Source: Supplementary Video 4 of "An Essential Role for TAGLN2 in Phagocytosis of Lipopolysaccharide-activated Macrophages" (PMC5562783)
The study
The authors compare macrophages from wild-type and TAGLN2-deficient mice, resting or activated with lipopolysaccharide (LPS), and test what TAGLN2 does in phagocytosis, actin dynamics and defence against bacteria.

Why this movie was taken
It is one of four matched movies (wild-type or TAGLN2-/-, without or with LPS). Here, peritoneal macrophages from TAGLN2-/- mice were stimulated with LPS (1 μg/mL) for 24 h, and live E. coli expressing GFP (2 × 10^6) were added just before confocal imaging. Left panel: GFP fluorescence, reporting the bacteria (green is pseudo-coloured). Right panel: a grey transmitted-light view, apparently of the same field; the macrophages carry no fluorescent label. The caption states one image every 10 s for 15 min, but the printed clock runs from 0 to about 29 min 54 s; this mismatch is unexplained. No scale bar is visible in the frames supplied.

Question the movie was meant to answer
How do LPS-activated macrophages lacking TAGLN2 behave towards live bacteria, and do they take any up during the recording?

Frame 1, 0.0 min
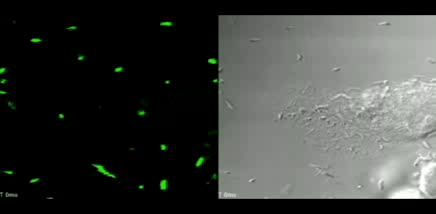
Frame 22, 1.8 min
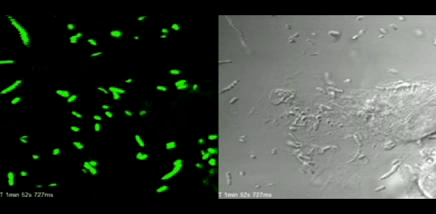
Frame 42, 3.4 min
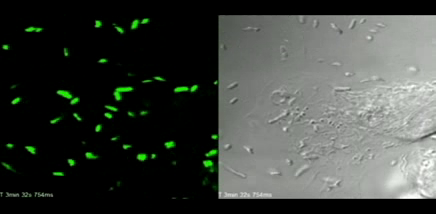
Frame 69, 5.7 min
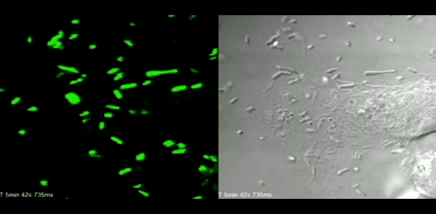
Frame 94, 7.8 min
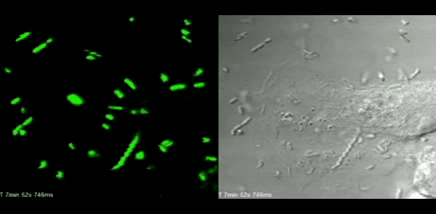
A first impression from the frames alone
Two bound bacteria fold together into one oval as the fold around them subsides. Seen: two separate rods become a notched crescent near 4.3 min, a rounded mass near 5.1 min and a smooth oval by 5.7-5.9 min. The ring-like fold around them disappears over the same period, and the GFP stays bright while the transmitted-light outline weakens. Inference: a contracting, actin-driven cup may have packed both bacteria into one spacious compartment, which would mean TAGLN2 is not needed for this step. It is not proven, because adhesion between bacteria on or under a subsiding ruffle would look similar.

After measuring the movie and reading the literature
Bacteria pack together beside a subsiding ruffle
At the thin edge of one activated mouse macrophage lacking TAGLN2, a short bacterium and a longer rod (perhaps two cells) swing together into one oval packet in about 50 seconds, after a ring-shaped membrane fold around them has mostly flattened; but another fold in the same cell was followed by a packed pair coming apart, and nothing shows whether either was sealed inside.

The limits come first. No membrane or actin marker, z-stack or outside-only antibody exists for this event, so neither a phagocytic cup nor a sealed compartment can be shown. The one extra test that could be run went against a simple ruffle-packing rule.

What is seen is clear. A short bacterium and a longer rod, possibly two cells end to end, lie within a ring-shaped fold at the margin of one TAGLN2-deficient macrophage. Between 4.0 and 4.7 min they swing together: the outline's long axis falls from 25 to 17 pixels while its area stays near 135. The oval looks smooth partly because green is near saturation; ridges remain inside it.

The fold's contrast falls from 20.7 at 2.2 min to 8.3 at 4.0 min, mostly before the rods move. A visibly contracting ring therefore did not pack them. The transmitted-light outline fades, but so do some unpacked neighbours, while others do not. The packet drifts 34 pixels, further than neighbours, though single bound bacteria drift too, some outward. Another rod seems to join at frames 162-187 and area falls by about 30% at frames 262-282. None of this proves uptake.

I followed three ring folds around at least two rods in this cell. Two were followed by compaction: the reported one, and another at frames 258-305. The third was followed by the opposite: a compact pair ringed at frames 209-229 opened and lay as two separate rods by frame 250. Thus 2 of 3, in one cell, with no measured chance rate. Ruffling and rearrangement occur together; cause is inferred.

In a wild-type LPS cell one compaction was measured, so the behaviour is not special to the knockout. Resting knockout cells bind too few bacteria to test it, and clumps form off the cells, keeping simple adhesion alive.

For TAGLN2, the movie shows only that packing can occur without it in one cell. It does not show that an uptake step is independent of it; the paper's own data show reduced uptake and weak cup actin (Figs 2d, 3d).

The paper prints the packet, unremarked, in its 900 s still (Fig. 2d), as several rods. The nearest paper I opened, PMC7948798, already shows ruffles rolling over particles and retracting in peritoneal macrophages. What remains is a small detail: bound rods shuffled into, and once out of, side-by-side packets at a ruffling margin. A membrane reporter with z-stacks across many folds, counted both ways, would settle it.

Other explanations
1. Bacterial or surface adhesion without uptake: hinged, live rods swing together on the cell surface. For: a packed pair in the same cell later opened and separated; clumps form off the cells in the resting knockout movie; another rod appears to join the oval. Against: fold beforehand in 2 events; inward movement. About 0.35; not excluded.
2. Rods trapped between cell and glass. For: one focal plane; some single neighbours also lose DIC contrast. Against: fold encloses the rods early. About 0.15, overlaps with 1.
3. One dividing cell or chain folding. For: the left rod is about twice as long as the short one and bends. About 0.3 as a detail of what was packed.
4. Display artefact (saturation, blended frames). Explains the smoothness only; axes change across de-duplicated points at constant area. Below 0.05.
5. Rounding or death of a bacterium. Against: internal ridges, rods visible in Fig. 2d. Below 0.03.

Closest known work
Nearest opened: PMC7948798 (passages). Mouse peritoneal macrophages in real-time 3D; cups arise from ruffles that roll over particles and can retract; slow sinking also occurs; several red cells ingested by one cell. Same: ruffle capture, cell type, retraction. Different: opsonised red cells, not rods moved against each other. Left as new: only the rearrangement of bound rods into (and, once, out of) side-by-side packets.
PMC5562783 (source, opened): same packet as a still; no dynamics.
PMC7416115 (opened, passages): cup organisation and uptake of elongated bacteria in Dictyostelium; no packing of two rods in those passages.
PMC5719076 (opened, passages): large phagosomes move persistently to the nucleus; speeds not comparable without a scale.
PMC12702681 (not opened; abstract): LPS ruffles form macropinocytic cups.
Searches: 9, open-access titles and abstracts only.

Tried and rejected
- Ring collapse as a reliable packing mechanism: rejected after the third fold.
- Contracting ring: rejected, contrast falls mostly before compaction.
- Loss of DIC outline as proof of uptake: rejected; mixed among neighbours.
- Inward movement as proof of uptake: rejected; singles drift too, in both directions.
- GFP intensity as a compaction measure: rejected, near ceiling; axes and area used.
- Circle fit of the ring found an inner edge (r = 5 px); replaced by a fixed box.
- Knockout-specific effect: rejected, similar packing in a wild-type LPS cell.
- A further fold beside the oval (f154-172) is not counted: the oval broadened with a joining rod, then returned to 16x9 px.
- No genotype count: wild-type bacteria too crowded, one movie per condition. A chance rate for packing without a fold was not measured.

